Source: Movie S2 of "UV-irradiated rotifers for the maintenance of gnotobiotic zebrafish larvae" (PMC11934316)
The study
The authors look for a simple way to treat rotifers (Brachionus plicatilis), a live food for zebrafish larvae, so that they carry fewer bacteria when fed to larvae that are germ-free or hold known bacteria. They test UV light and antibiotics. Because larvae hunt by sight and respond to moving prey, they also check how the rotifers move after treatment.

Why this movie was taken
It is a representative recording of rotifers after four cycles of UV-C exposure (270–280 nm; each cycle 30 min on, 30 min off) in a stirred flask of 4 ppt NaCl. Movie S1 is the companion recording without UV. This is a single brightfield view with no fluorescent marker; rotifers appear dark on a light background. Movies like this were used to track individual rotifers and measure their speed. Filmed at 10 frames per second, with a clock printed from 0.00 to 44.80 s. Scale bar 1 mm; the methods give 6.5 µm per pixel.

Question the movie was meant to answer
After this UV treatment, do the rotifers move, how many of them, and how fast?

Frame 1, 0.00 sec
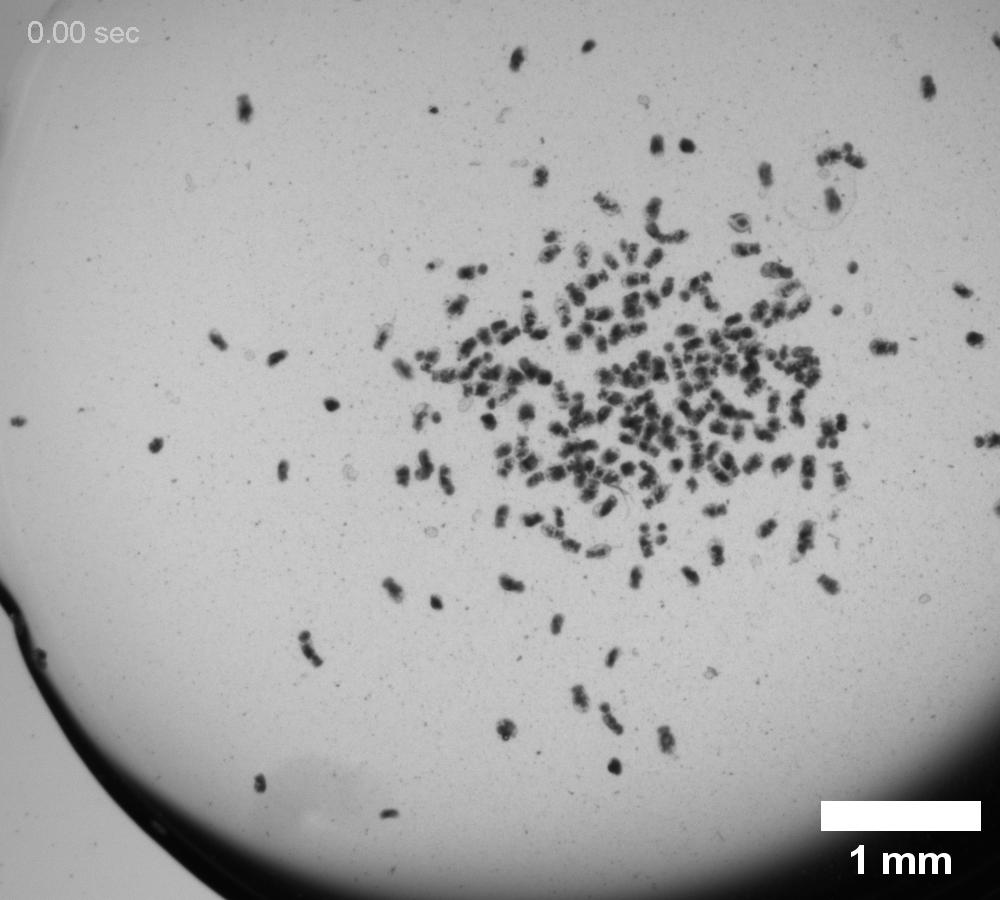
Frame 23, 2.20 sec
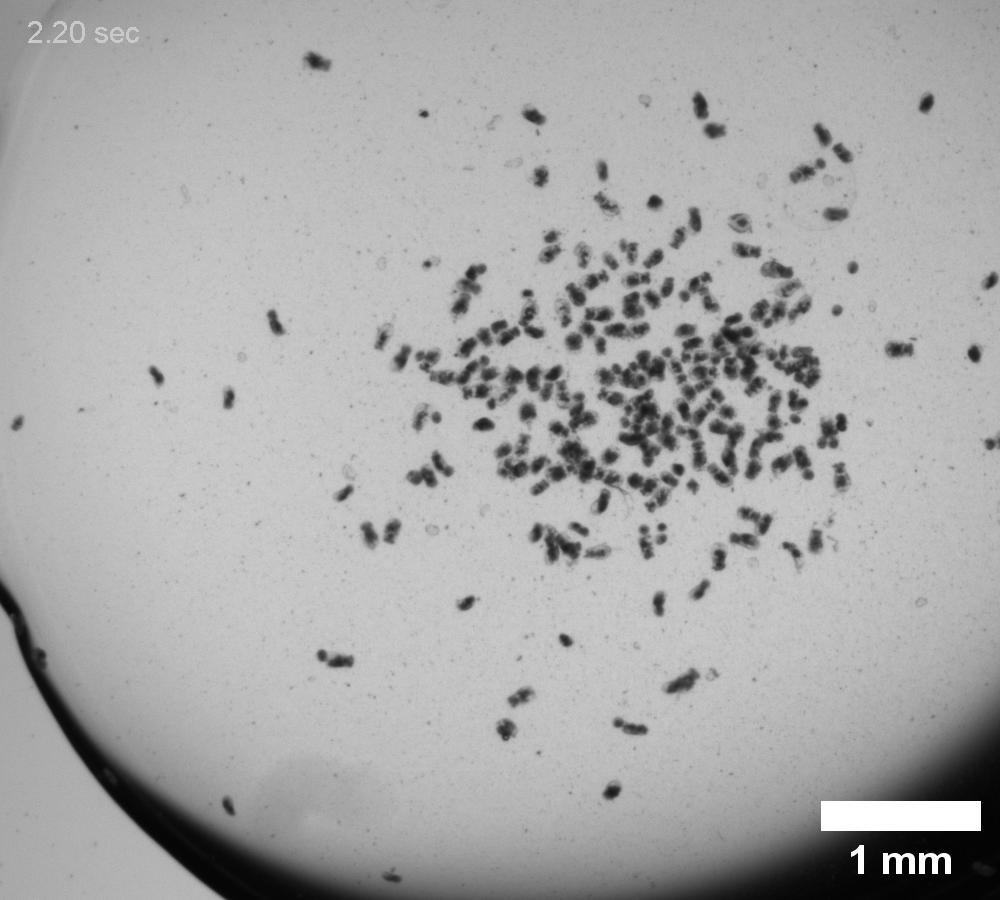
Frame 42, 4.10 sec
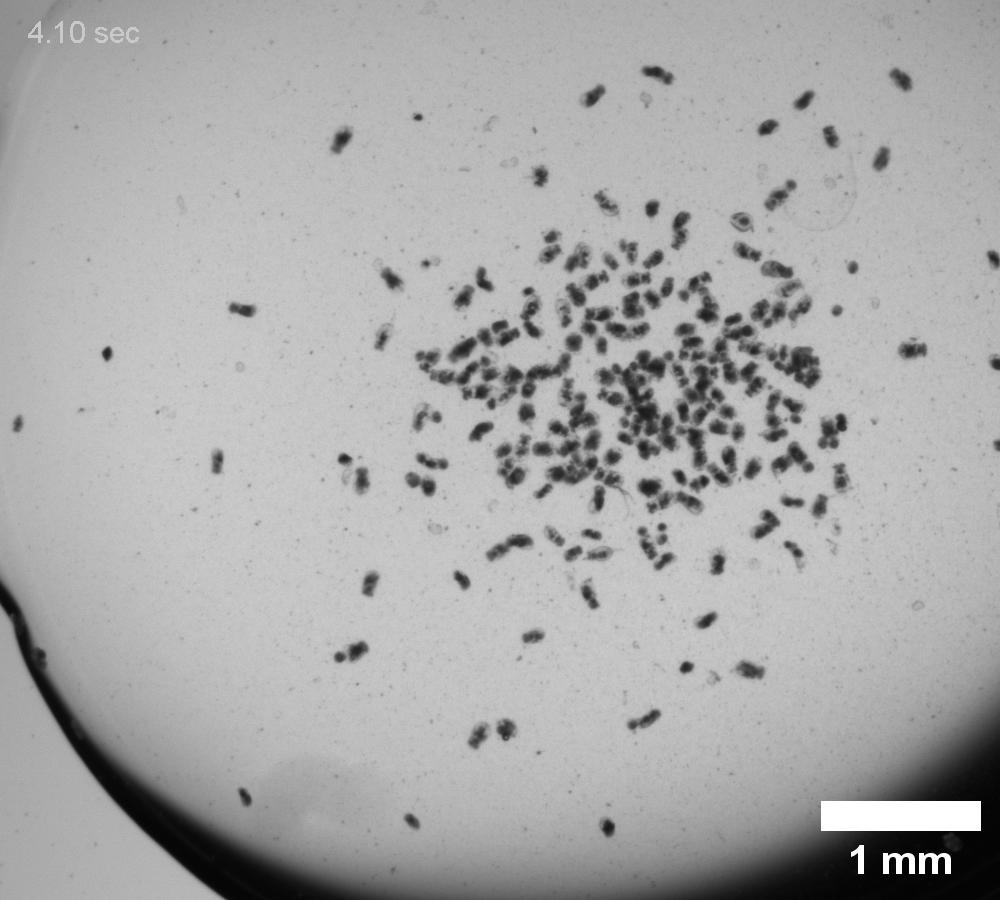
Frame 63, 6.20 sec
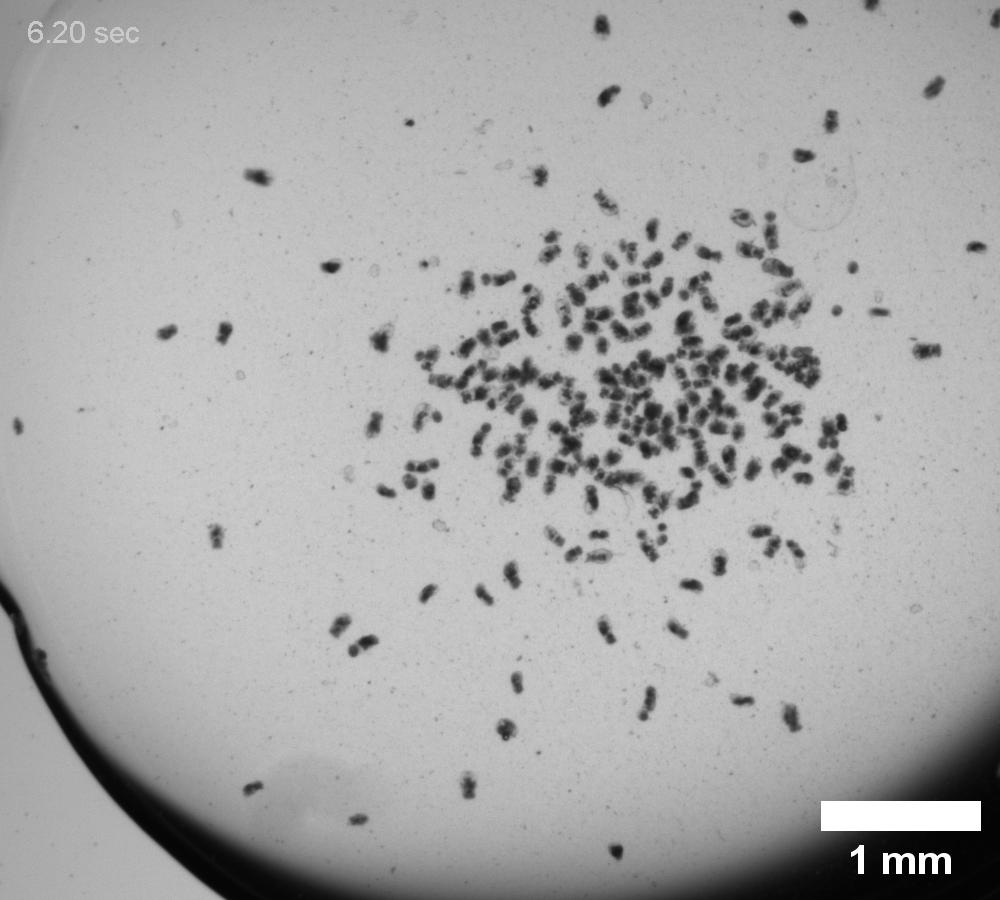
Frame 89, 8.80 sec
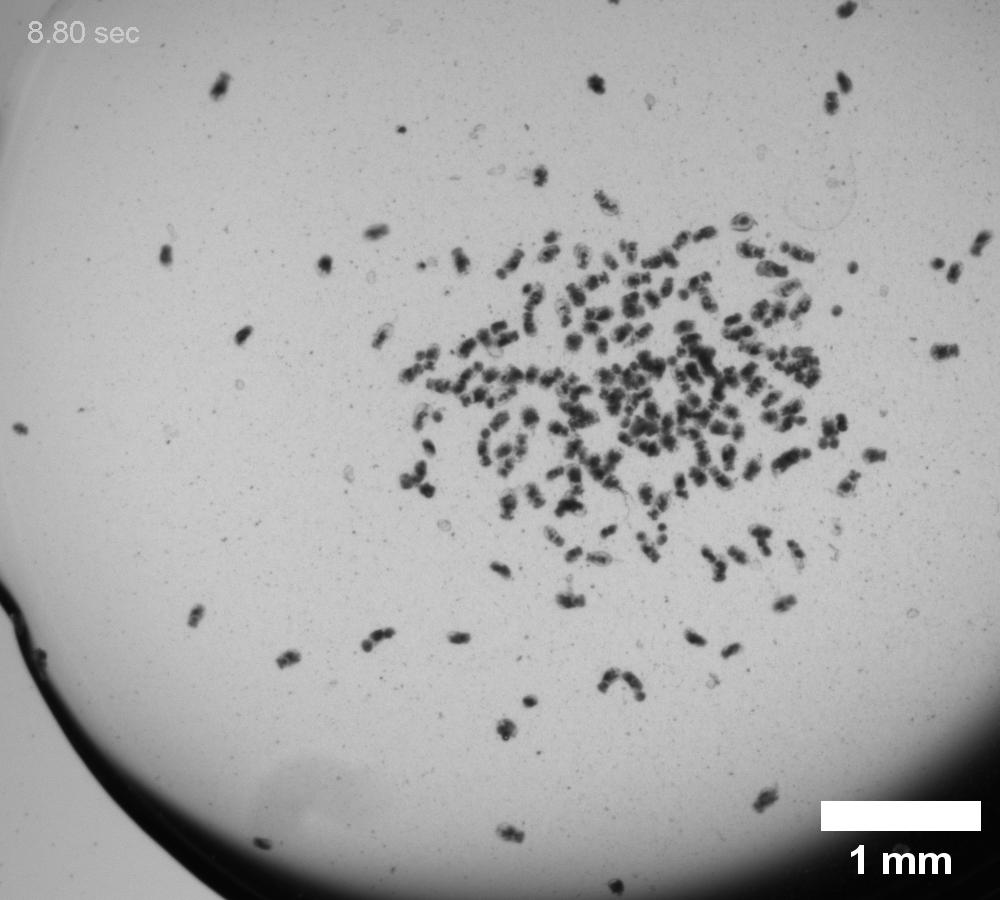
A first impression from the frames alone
The lower mean speed after UV may partly reflect which animals are swimming, not only weaker cilia. From the earlier tracking: treated free swimmers average 0.13 mm/s against 0.34 mm/s untreated, but about 30 are free at any moment against about 19, and the treated crowd rearranges while the untreated one is almost still. Inference: if UV, starvation or stirring loosens foot anchorage or makes resting animals leave, slow and egg-carrying animals would join the tracked pool and lower the mean without equal loss of thrust. The top of the treated range reaches near 0.4 mm/s, so some animals keep strong propulsion. A general slowing remains possible, and one field per condition cannot separate the two.

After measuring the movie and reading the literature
UV-treated rotifers: even the fastest swim slower
In the one UV-treated recording even the fastest rotifers swim at roughly half the speed of the fastest untreated ones, so extra slow animals among the swimmers can explain only a minor part of the lower average.

Rotifers swim with a ciliated corona. The source paper reports that motile animals are slower after UV-C. The first reader asked whether the mean falls partly because slow or egg-carrying animals join the swimmers while others keep their thrust. The decisive tests, following individuals through UV, a stirred no-UV movie and beat frequency, cannot be run on these files. What can be tested is one prediction: fast swimmers should still be present among the extra slow ones.

The starting numbers hold: 0.128 mm/s treated against 0.351 untreated (103 and 92 tracks), with more free swimmers, 37 against 22 per frame. But the treated field also holds more animals, so the free share is about 14% against 11% by a rough area count. The treated crowd rearranges more.

The prediction fails in this pair of movies. No treated track mean of 103 exceeds the untreated median, and animals above 0.25 mm/s fall from 14.0 to 3.3 per frame. The 0.4 mm/s offered as preserved propulsion is a single best 2-s burst; untreated bursts reach 0.7. Dropping the slowest 40% of treated tracks closes 18% of the gap; in five snapshots counting each animal once it closes 16-37%. A synthetic mixture shows that the test would detect dilution. So recruits might supply up to about a third in the worst snapshot, assuming the original pool did not shrink, but nothing shows that they do.

Two details bear on recruits. Egg-carrying tracks are slower (11 tracks, 0.079 against 0.130), yet account for about 3% of the gap. Animals leaving the crowd were not slower after UV, with only six fragments, though they were slightly slower in the untreated movie. In the paper the motile fraction does not rise after UV (Fig. 1C).

Pooled fragments suggested that slow animals lose more than fast ones (ratios 0.25 to 0.46). Snapshots do not reject a single factor (p 0.12-0.87), so that stays open.

Cause is a separate matter. Fig. S1 plots zero-cycle replicates near 240 µm/s, below the 350 line that Movie S1 matches, so comparing the two movies may overstate the UV part; the reason is not given in the caption.

The mean slowdown is in the paper, and separating slow swimming from attachment is known for chemical stress (PMC10121490). What is left is a modest bound from one pair of movies.

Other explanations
1) Slow resting animals join and dilute an intact fast pool (first reader). Against: fast swimmers are largely missing (0 of 103 track means above the untreated median); Fig. 1C shows motile fraction about 0.2, 0.9 and 1.0 of control; treated tracks emerging from the crowd are not slower (6 fragments, mean 0.148, against 0.121 for 100 not seen in it; too few to decide); speed falls within the treated movie (0.129 to 0.106) while free swimmers fall, not rise (38.9 to 35.5 per frame). For: more free swimmers, more crowd rearrangement, and a trim bound reaching 37% in one snapshot. Main cause 0.03; some contribution 0.4.
2) Egg carriers lower the mean. For: 11 treated tracks judged by eye (not blind) average 0.079, against 0.130 for 69 others, p = 0.009. Against: excluding them lifts the mean about 0.007 mm/s, about 3% of the gap (calculated), and by 0.002-0.010 in snapshots. Real but minor, 0.7.
3) Complete replacement: former fast swimmers stop and different, slower ones swim. Not excluded by speeds; 0.1. It still means loss in the fast animals.
4) Handling, unfed time or batch rather than UV. For: Fig. S1 has zero-cycle points near 240 µm/s, below the 350 line that Movie S1 matches; unexplained in the caption. Against as sole cause: means then fall to about 135 by four cycles; antibiotic treatment for 3.5 h did not change speed, though without the same stirring. Partial role 0.5.
5) Tracking artefact, 0.02: stable across thresholds, frame-weighting and snapshots.

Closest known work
PMC11934316 (source; passages, Fig. 1, S1, S2 opened): same mean slowdown; means only.
PMC10121490 (opened at passages), nearest in idea: in B. koreanus under chemical and salinity stress it separates slower swimming from attachment scored as zero speed. Differs: no UV in the stressors listed, and attachment rises.
PMC12473341 (opened at passages): B. plicatilis speed distributions under bisphenol A, with slow and fast subpopulations. Differs: chemical, single animals in microwells.
PMC5065615 (opened at passages): swimming speed with age and drugs in B. manjavacas.
Left as new: only the bound on how much recruits could explain, from one movie pair. Searches returned no UV-C rotifer swimming study other than the source; they cover openly licensed titles and abstracts only.

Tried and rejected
Body area as an egg proxy: no relation with speed in the treated movie (rho -0.11, p = 0.28), although larger untreated animals swim faster (rho 0.34); replaced by eye. Uneven slowing as a firm claim: withdrawn after the snapshot test. An upper bound of 20% for recruits: widened to about a third for the same reason. Emergers in the untreated movie were slightly slower than others (10 fragments, 0.293 against 0.343), so recruits can be slower in principle. Path curvature measured but not used: it depends on speed and projection. Beat frequency not attempted at 10 fps. The first snapshot script failed and was corrected.

